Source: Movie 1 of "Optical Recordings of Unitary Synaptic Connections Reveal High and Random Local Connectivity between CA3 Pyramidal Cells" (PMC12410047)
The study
The authors use voltage imaging in acute hippocampal slices from rats to test for synaptic connections between individual CA3 neurons, mainly pyramidal cells, without patch pipettes. Spontaneous action potentials (APs) of one cell serve as the trigger for examining signals in the others.

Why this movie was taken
It illustrates the basic imaging signal. Neurons sparsely express soma-targeted Voltron (delivered by AAV) labelled with the dye JF549; its fluorescence falls when the membrane depolarizes, so depolarization appears dark in these grey ΔF/F0 images. Single panel, widefield camera, room temperature. The movie shows averages of spontaneous APs from 20 cells, not one continuous recording; the cells seem to be shown one after another, but this is not stated. Acquisition was at 1 kHz over a field of about 956 × 598 µm; playback timing is not given, and no clock or scale bar is visible in the frames checked. Cell types and layers are not labelled.

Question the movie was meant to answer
What does the averaged AP signal of each cell look like in space and time, and how well can it be assigned to an individual cell?

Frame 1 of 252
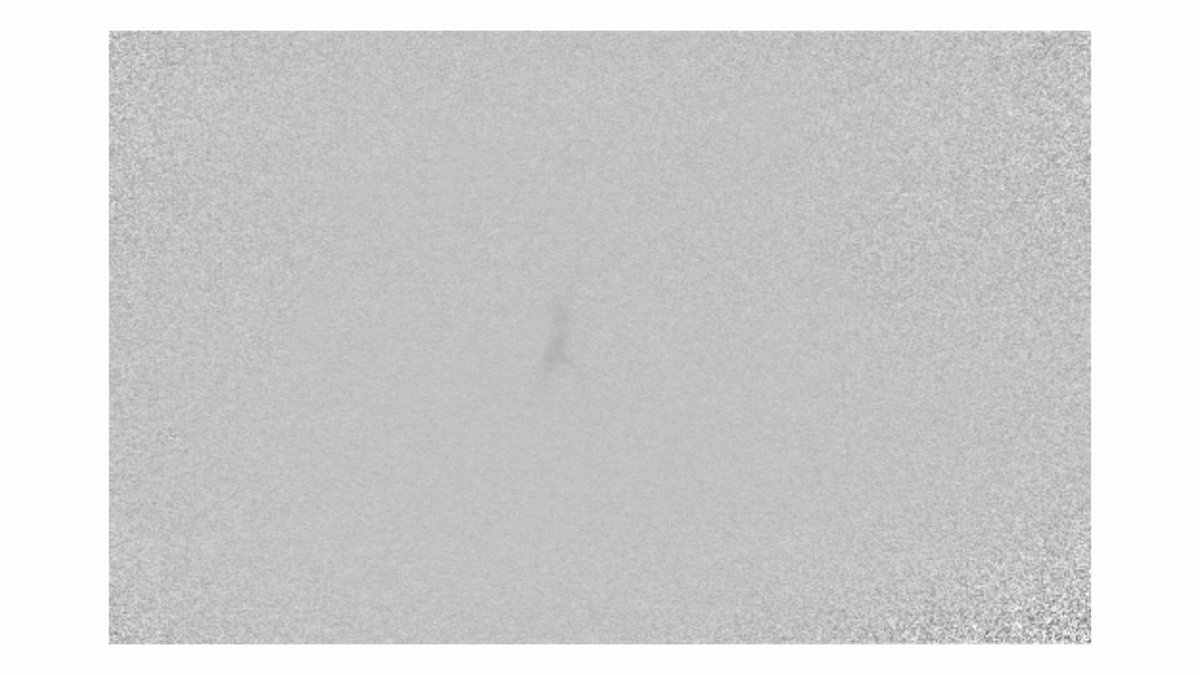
CA3 is a recurrent network: pyramidal cells receive mossy fibre input from the dentate gyrus and also excite one another through axon collaterals, while local interneurons restrain them. Any single pyramidal-to-pyramidal connection is sparse and usually weak, so finding one requires knowing exactly which cell fired and when. In a spike, sodium channels open, usually first in the axon initial segment, and the depolarization invades the soma and dendrites before potassium currents repolarize the membrane, all within milliseconds. Voltron-JF549 reports this as a loss of fluorescence. Soma targeting concentrates the sensor on the cell body and nearest dendrites, which limits overlap between neighbours. Averaging many spontaneous spikes of one cell suppresses activity not locked to them, setting up the test of whether each signal belongs to one neuron.

Here one neuron near the centre is already weakly depolarized relative to baseline: its soma darkens faintly, along with a thick process on one side and finer branches on the other. That shape suggests a pyramidal cell with apical and basal dendrites, though its type is not labelled. The faintness fits the approach to a spike or its foot, but one frame cannot exclude a decaying tail. No other cell responds detectably; the grain toward the edges probably reflects low baseline fluorescence, not activity.

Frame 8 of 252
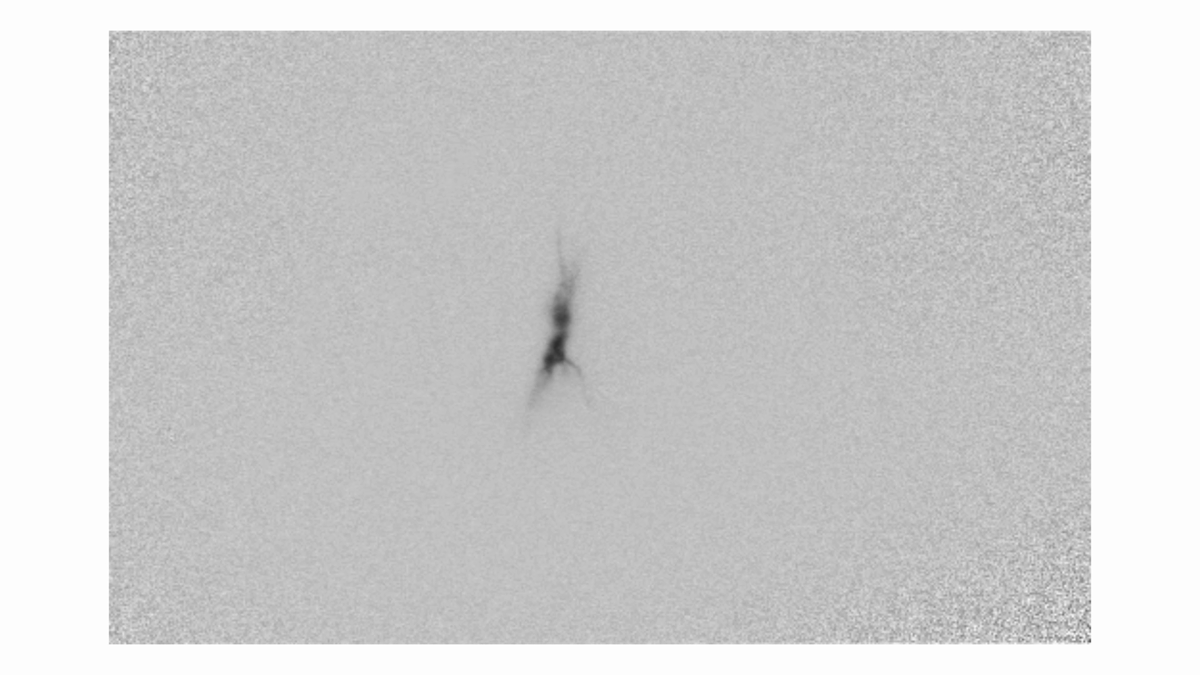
The neuron has now fired. Its soma and proximal dendrites went from faintly to strongly depolarized in one step, which supports reading the first frame as the foot of the spike rather than a tail. Regenerative sodium current probably drives this steep rise.

The somatic signal then grows by about another 15%, while the depolarization becomes clearer farther out, along a thin distal process on the apical-looking side and one basal-looking branch. The other basal-looking branch was already distinct early and does not rise further. This sequence fits a spike spreading into the dendrites, with each branch peaking at its own time. The early branch could carry the axon, but that is a guess. Only two new images appear here, the first held for several frames; if they are successive samples of the 1 kHz recording they lie 1 ms apart, too coarse for a conduction speed.

No separate cell elsewhere responds, so the averaged signal is well confined. The two dark swellings probably belong to one soma and its thick dendrite, although an overlapping, synchronously active second cell is not excluded.

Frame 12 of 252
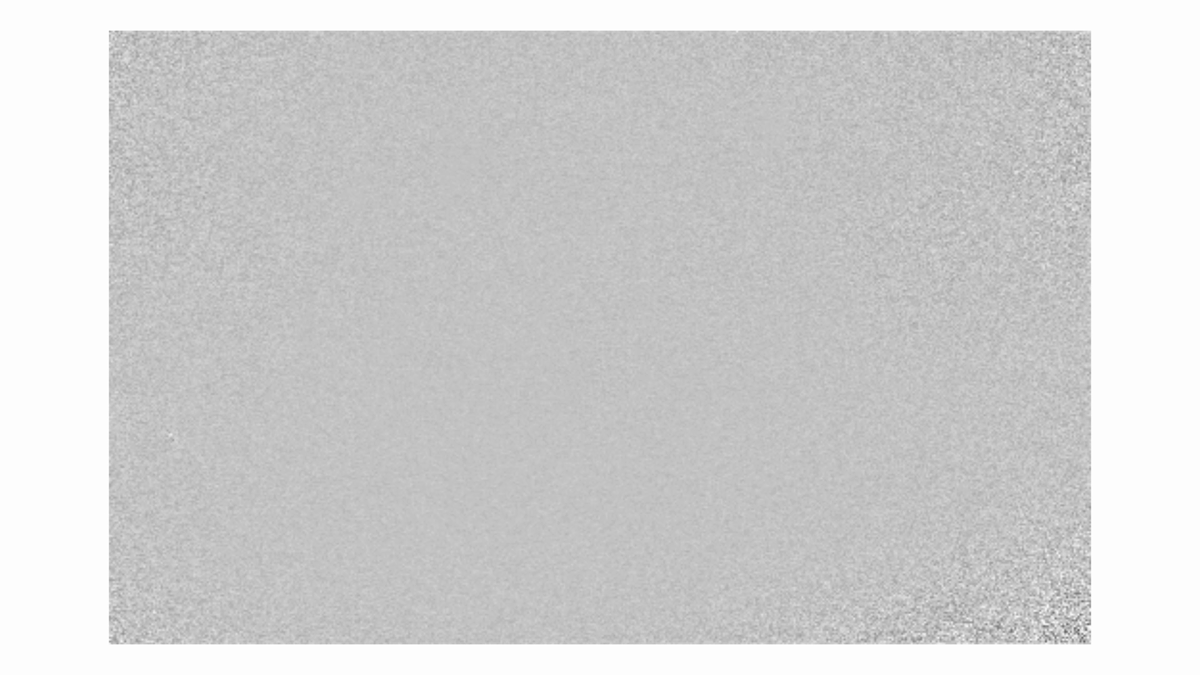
No neuron in the field now shows a detectable voltage change: the soma and every dendrite that were strongly depolarized four frames ago have returned to background together. One explanation is repolarization, with sodium channels inactivating and potassium channels carrying the membrane back to rest. However, CA3 pyramidal cells often keep a slow afterdepolarization after a spike, and here not even a faint tail is left. The movie may therefore have moved on to the quiet period before another cell's averaged spike. About 12.6 frames per cell, if the 20 cells share the movie equally, fits that reading, but these frames cannot settle it, so this is not a measure of spike decay.

The cell's disappearance, dendrites included, confirms that the dark shape was transient activity, not anatomy. The lack of responding neighbours does not rule out synaptic connections, since unitary synaptic potentials are tiny beside a spike and would probably be invisible on this grey scale.

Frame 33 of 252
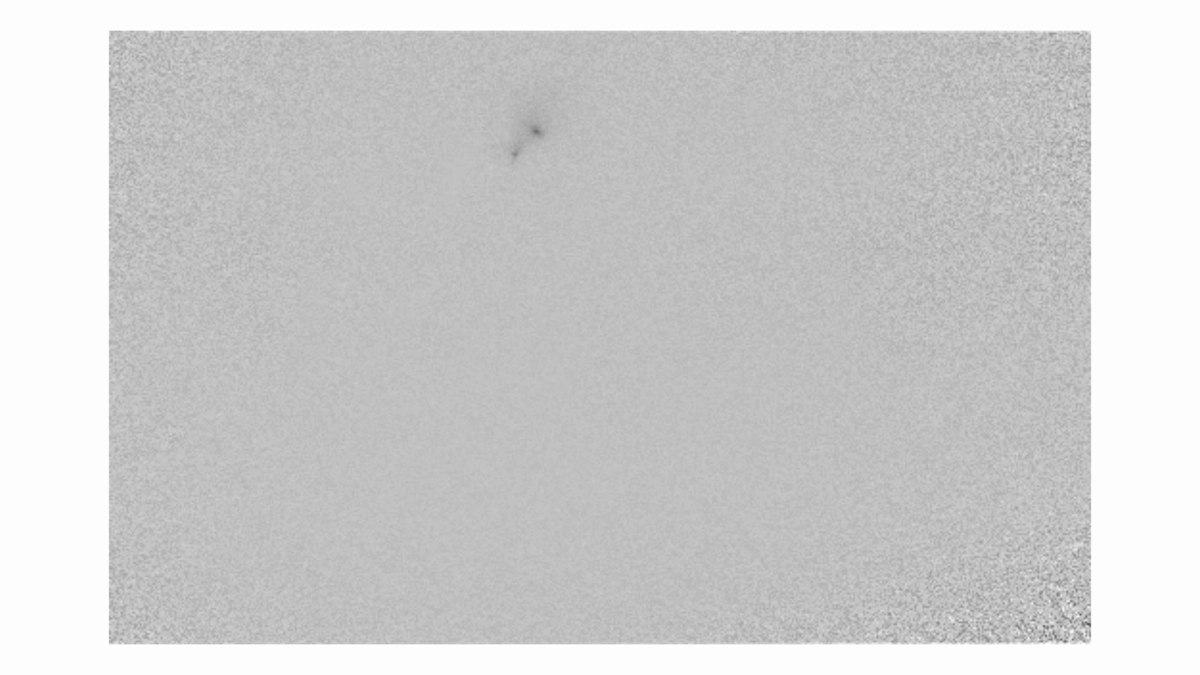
Two neurons fire in turn, each alone. The first, near the centre, depolarizes in its soma, a thick apical-looking process and two basal-looking branches, as expected of a pyramidal cell. While the soma stays depolarized, the signal lengthens along one basal-looking branch, consistent with a spike spreading into the dendrites. The cell then drops to background without a tail.

A second neuron, about 250 µm away, then depolarizes, starting with a faint foot. It shows two compact foci about 30 µm apart in a weak haze; both persist to this frame, about 10% weaker, perhaps the start of repolarization. They may be one cell's soma and dendrite, or two synchronous cells; scattered or out-of-focus light probably makes the haze, limiting certainty of assignment.

Each average so far consists of just three images, held about four frames each: one blank or with a faint foot, then two with the spike. If these are successive 1 kHz samples, each cell is followed for only about 3 ms around its spike, so the abrupt disappearances are switches of average and do not show repolarization. Neither neuron visibly responds to the other's spike.

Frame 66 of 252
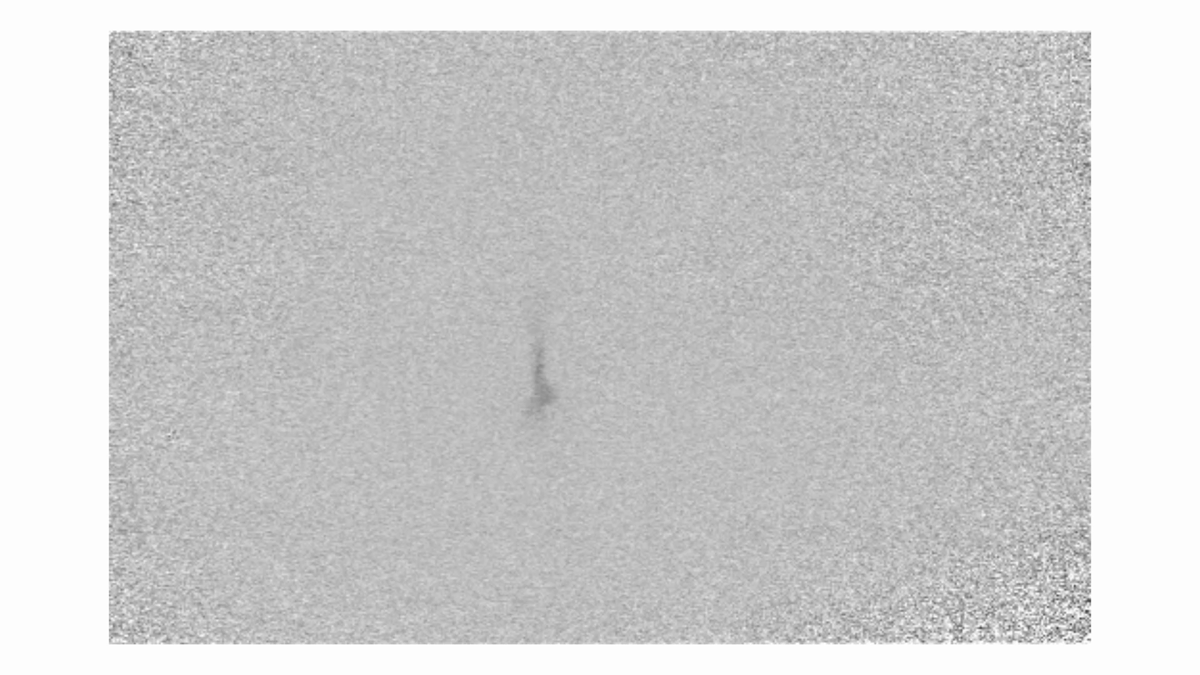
Three neurons fire in succession. The first goes from a faint foot to strong depolarization of a tapered soma, a long apical-looking dendrite and a short opposite process. While its soma stays depolarized, a fork at the distal end of the dendrite becomes clearer, consistent with a spike spreading outward. The next neuron, about 440 µm away, gives a compact somatic signal with only short processes, perhaps because its dendrites lie out of focus or carry little sensor; its shape does not identify its type.

The neuron active now lies only about 60 µm from the first, with a parallel dendrite, as expected of pyramidal cells sharing a layer. The first shows no response, so close neighbours can be separated here. The stronger grain probably means fewer spikes were averaged.

One caution: a faint parallel streak accompanies the first neuron's foot and spike. It matches in place and outline the neuron that opened the movie, at about 4% of that cell's own spike, and it is equally strong before and during the trigger's spike. A steady offset of this kind suits residual or slowly correlated activity of a frequently firing cell better than a synaptic response to this spike.

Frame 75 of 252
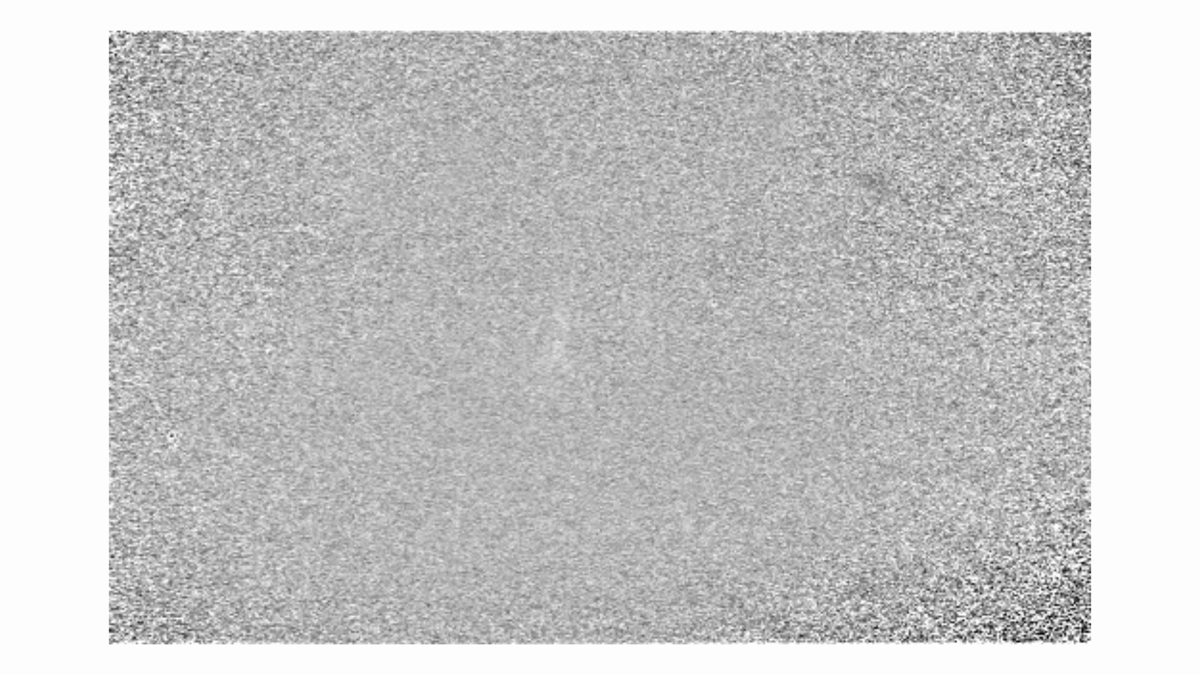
The neuron that was firing partly repolarizes: its soma and proximal dendrite lose about a third of their signal, while the fainter dendrite beyond about 60 µm changes little. This is the clearest decline so far short of a full disappearance, and it fits potassium currents bringing the spike down.

During this decline, a second structure about 100 µm away, silent in the previous image, shows a faint, slanted depolarization. If successive images are 1 ms apart, it follows by only about that much. In other work, CA3 pyramidal cells recruit interneuron spikes within 1–3 ms but other pyramidal cells only after 10–15 ms (PMC3884140), so a driven interneuron is possible, but a few coincident spikes in a small average would look the same.

Both signals are now gone and the grain is stronger, so another, smaller, average has probably begun. A dark spot lies exactly where the compact distant neuron fired two averages ago, so that cell is probably depolarized again, before this trigger's spike. A pale patch fills the outline of the movie's first neuron and means hyperpolarization relative to baseline; inhibition is possible, but spikes of that cell within the baseline period would look the same.

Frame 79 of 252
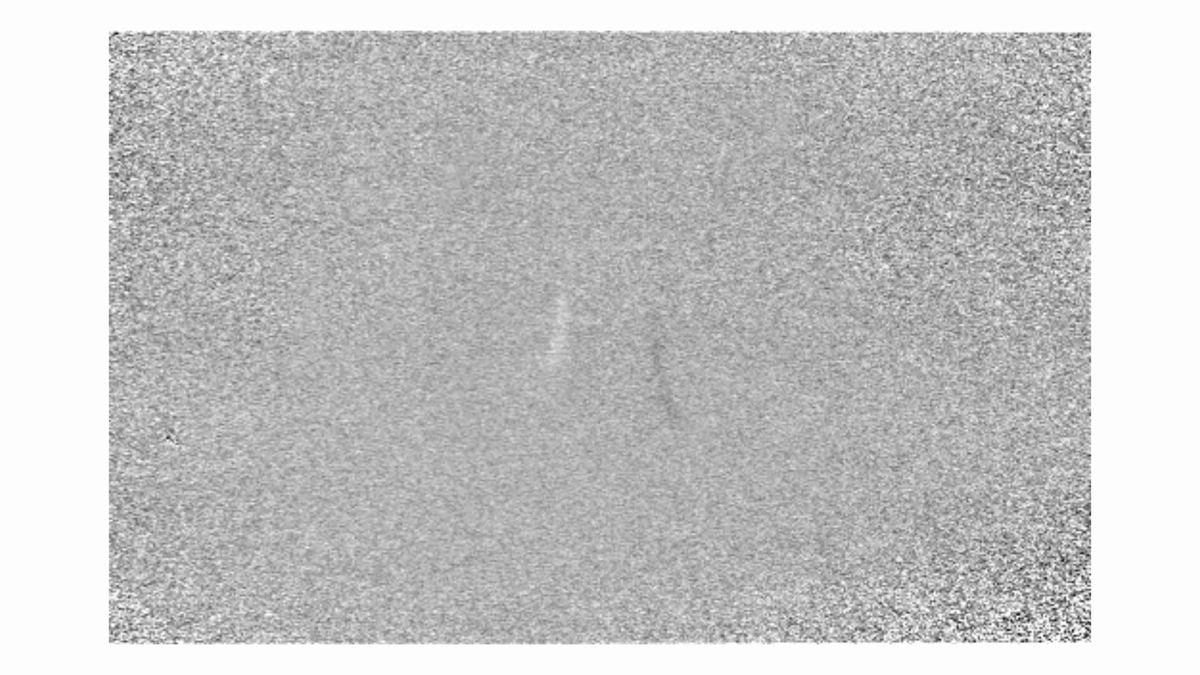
Two neurons about 100 µm apart now depart from baseline in opposite directions. One shows a slanted depolarization along a thin process. It lies over 200 µm from the late partner seen earlier, on the other side of the previous trigger, so it is a different cell. Its averaged signal is comparable with the weaker spikes seen so far and looks poor mainly because the grain is so strong, so it is probably the spike of this average's trigger, although a subthreshold response is not excluded.

The pale patch has sharpened into an elongated, dendrite-like streak that fits the outline of the neuron that opened the movie, making random noise unlikely. It means this membrane is more negative than its reference level. Inhibition or an afterhyperpolarization could do that, but so could a few spikes of this frequently visible neuron falling in the baseline period, which a small average would not cancel; the strong grain fits that.

The compact distant cell has returned to background. Its depolarization, about 60% of its own earlier averaged spike, therefore ended as the slanted neuron became active. It may have fired just before the trigger in some trials, but in so small an average a chance coincidence is as likely as an upstream connection.

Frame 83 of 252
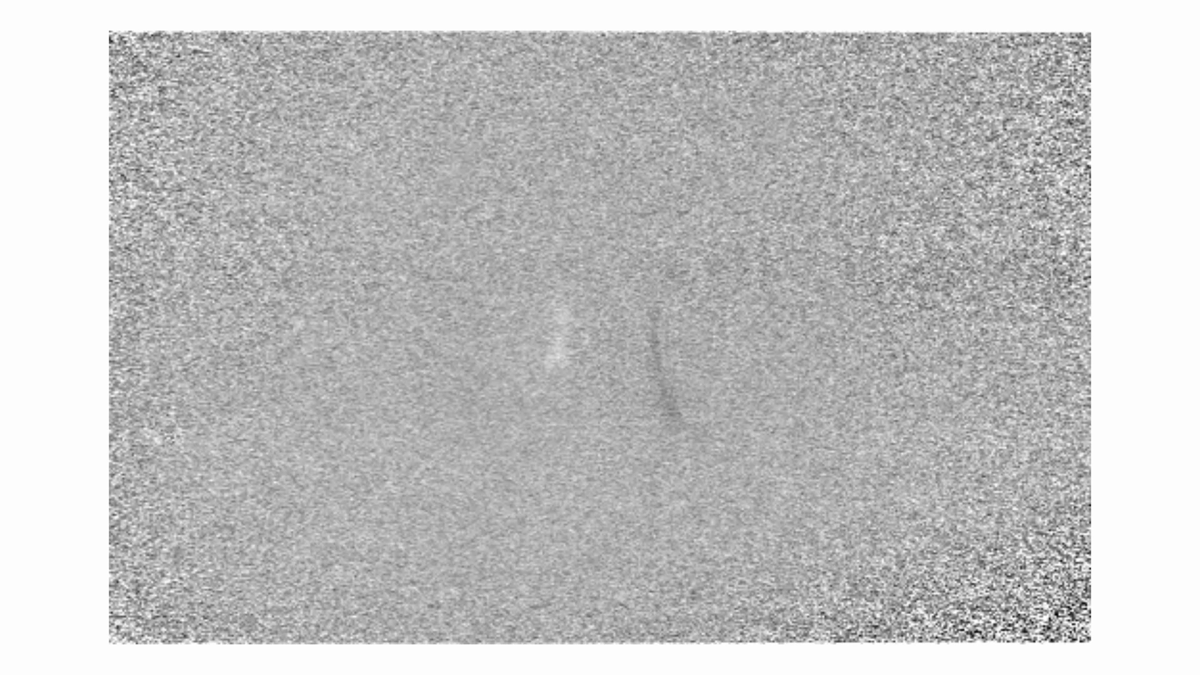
The slanted neuron stays depolarized and fills in: its streak is now a continuous curved process over 100 µm long, thickening toward one end, probably the soma. The gaps along the dendrite have closed while the somatic signal has changed little beyond the grain, so this is consistent with a spike spreading along the dendrite but is weak evidence for it. The persistence over two images argues against a brief foot. Summed synaptic input, or this cell's spikes at slightly scattered times, would look similar.

The pale neuron about 100 µm away stays negative to its reference, at roughly a sixth of the size of its own earlier spike. It was already negative before the slanted neuron became active, which argues against inhibition triggered by this spike and favours an offset from its own spikes contaminating the baseline, although ongoing inhibition is possible.

The compact distant cell remains at background. The only depolarized cell that lasts through this average is therefore the slanted one, which makes it the likely trigger; correlated network activity could still have engaged the others without a direct connection.

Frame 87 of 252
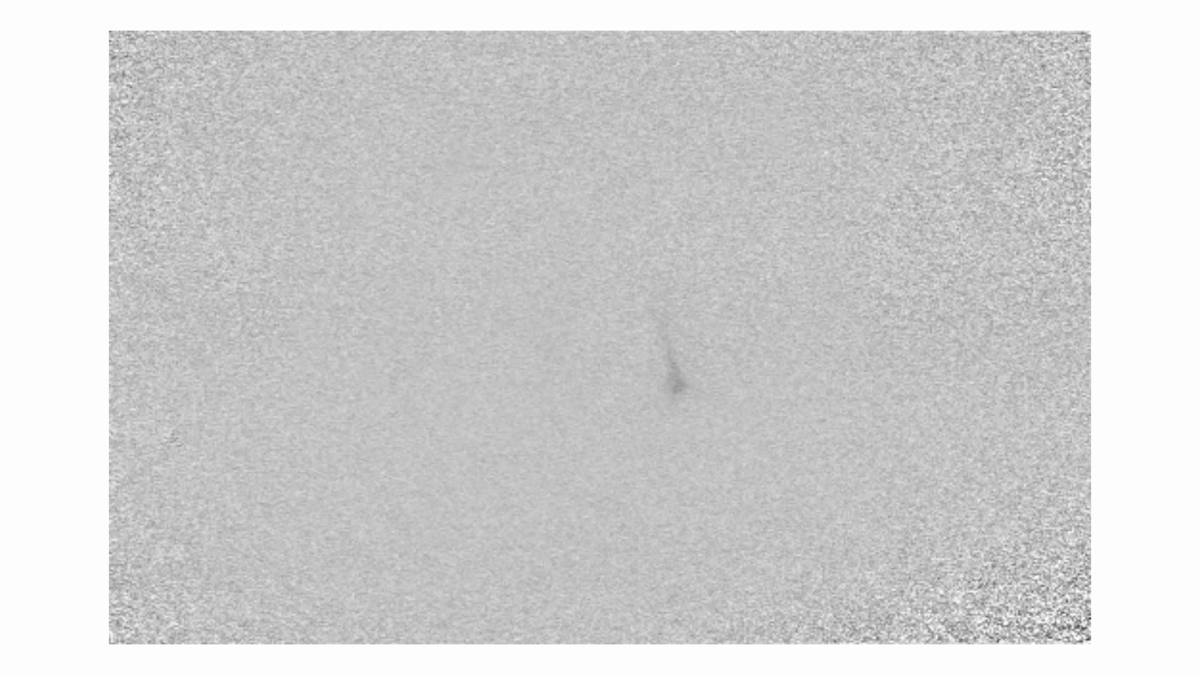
The neuron now depolarizing has a compact soma and a single tapering, apical-looking dendrite roughly 80 µm long, the layout expected of a pyramidal cell. Its signal is modest and strongest at the soma, so it may be the foot or early rise of a spike, before the dendrite is fully invaded; one frame cannot exclude a later phase. If this is the first image of a new average, its depolarization is unusually early, since in the earlier averages that image was blank or held only a faint foot. A slow approach to threshold, or spikes jittered around the trigger time, could explain that.

The soma lies about 35 µm from the thick end of the earlier curved process, and the two dendrites run almost in parallel, coming within about 10 µm of each other. It is therefore probably a close neighbour rather than the same cell, but the near-overlap makes this assignment less secure.

The pale neuron's negative offset has vanished while the grain dropped sharply, which points to a new average, probably built from more spikes. The offset therefore probably belonged to the previous small average, as baseline contamination would predict, although trigger-linked inhibition would disappear at a switch too. Neither signal's loss shows recovery toward rest.

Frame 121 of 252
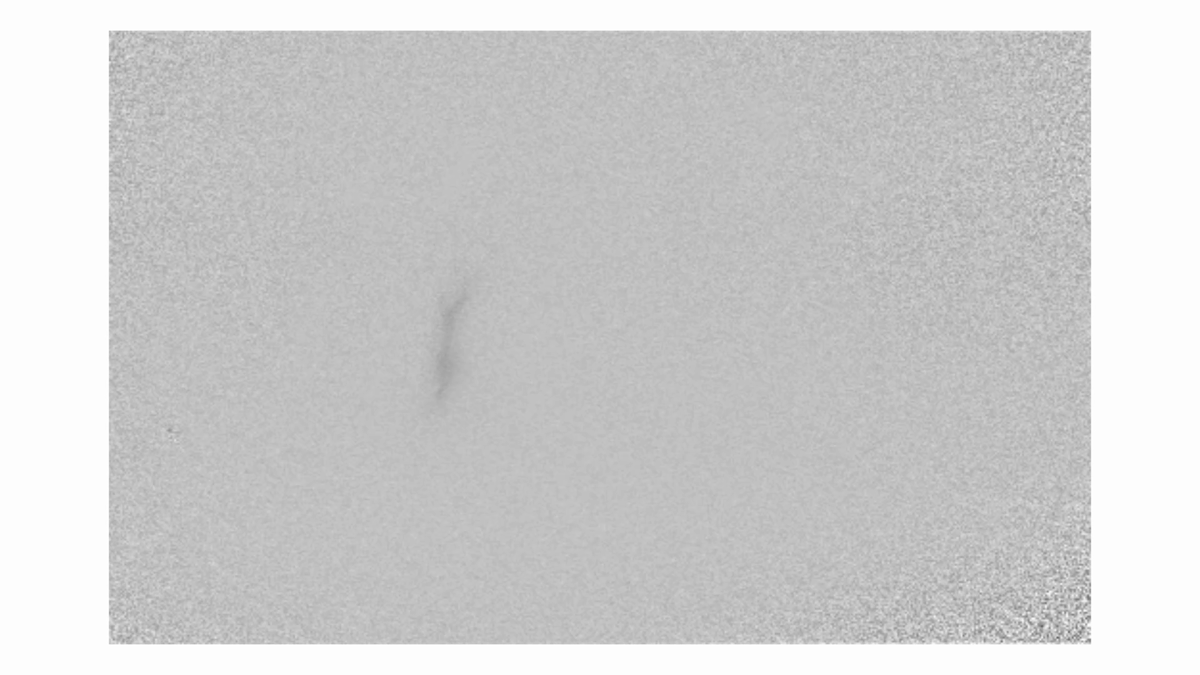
Three neurons take their turn. The first goes from weak to strong depolarization of its soma and apical-looking dendrite, roughly doubling, which confirms the earlier signal as the foot or early rise of a spike. A thin basal-looking process appears, and the distal dendrite becomes slightly clearer while the soma stays depolarized, again consistent with dendritic invasion.

A second neuron, roughly 365 µm away, gives a stronger, more extensive signal: a branching apical-looking side and several splayed basal-looking dendrites, the layout expected of a pyramidal cell. Its finer apical-looking branches become clearer while its core holds steady, probably because they peak later. Its several dark swellings leave open an overlapping, synchronous neighbour. A very faint depolarization at the site of the movie's first neuron precedes and accompanies this spike, then is gone, again more like background activity of a busy cell than a follower.

After a quiet gap, a third neuron about 140 µm from the second depolarizes along a spindle-shaped body and forked process. It has already held this level through two images, the forked end becoming slightly clearer, so this is its spike and not a foot; the weak, soft signal suggests a cell lying out of focus. The low grain suggests a large average, yet no neighbour visibly responds.

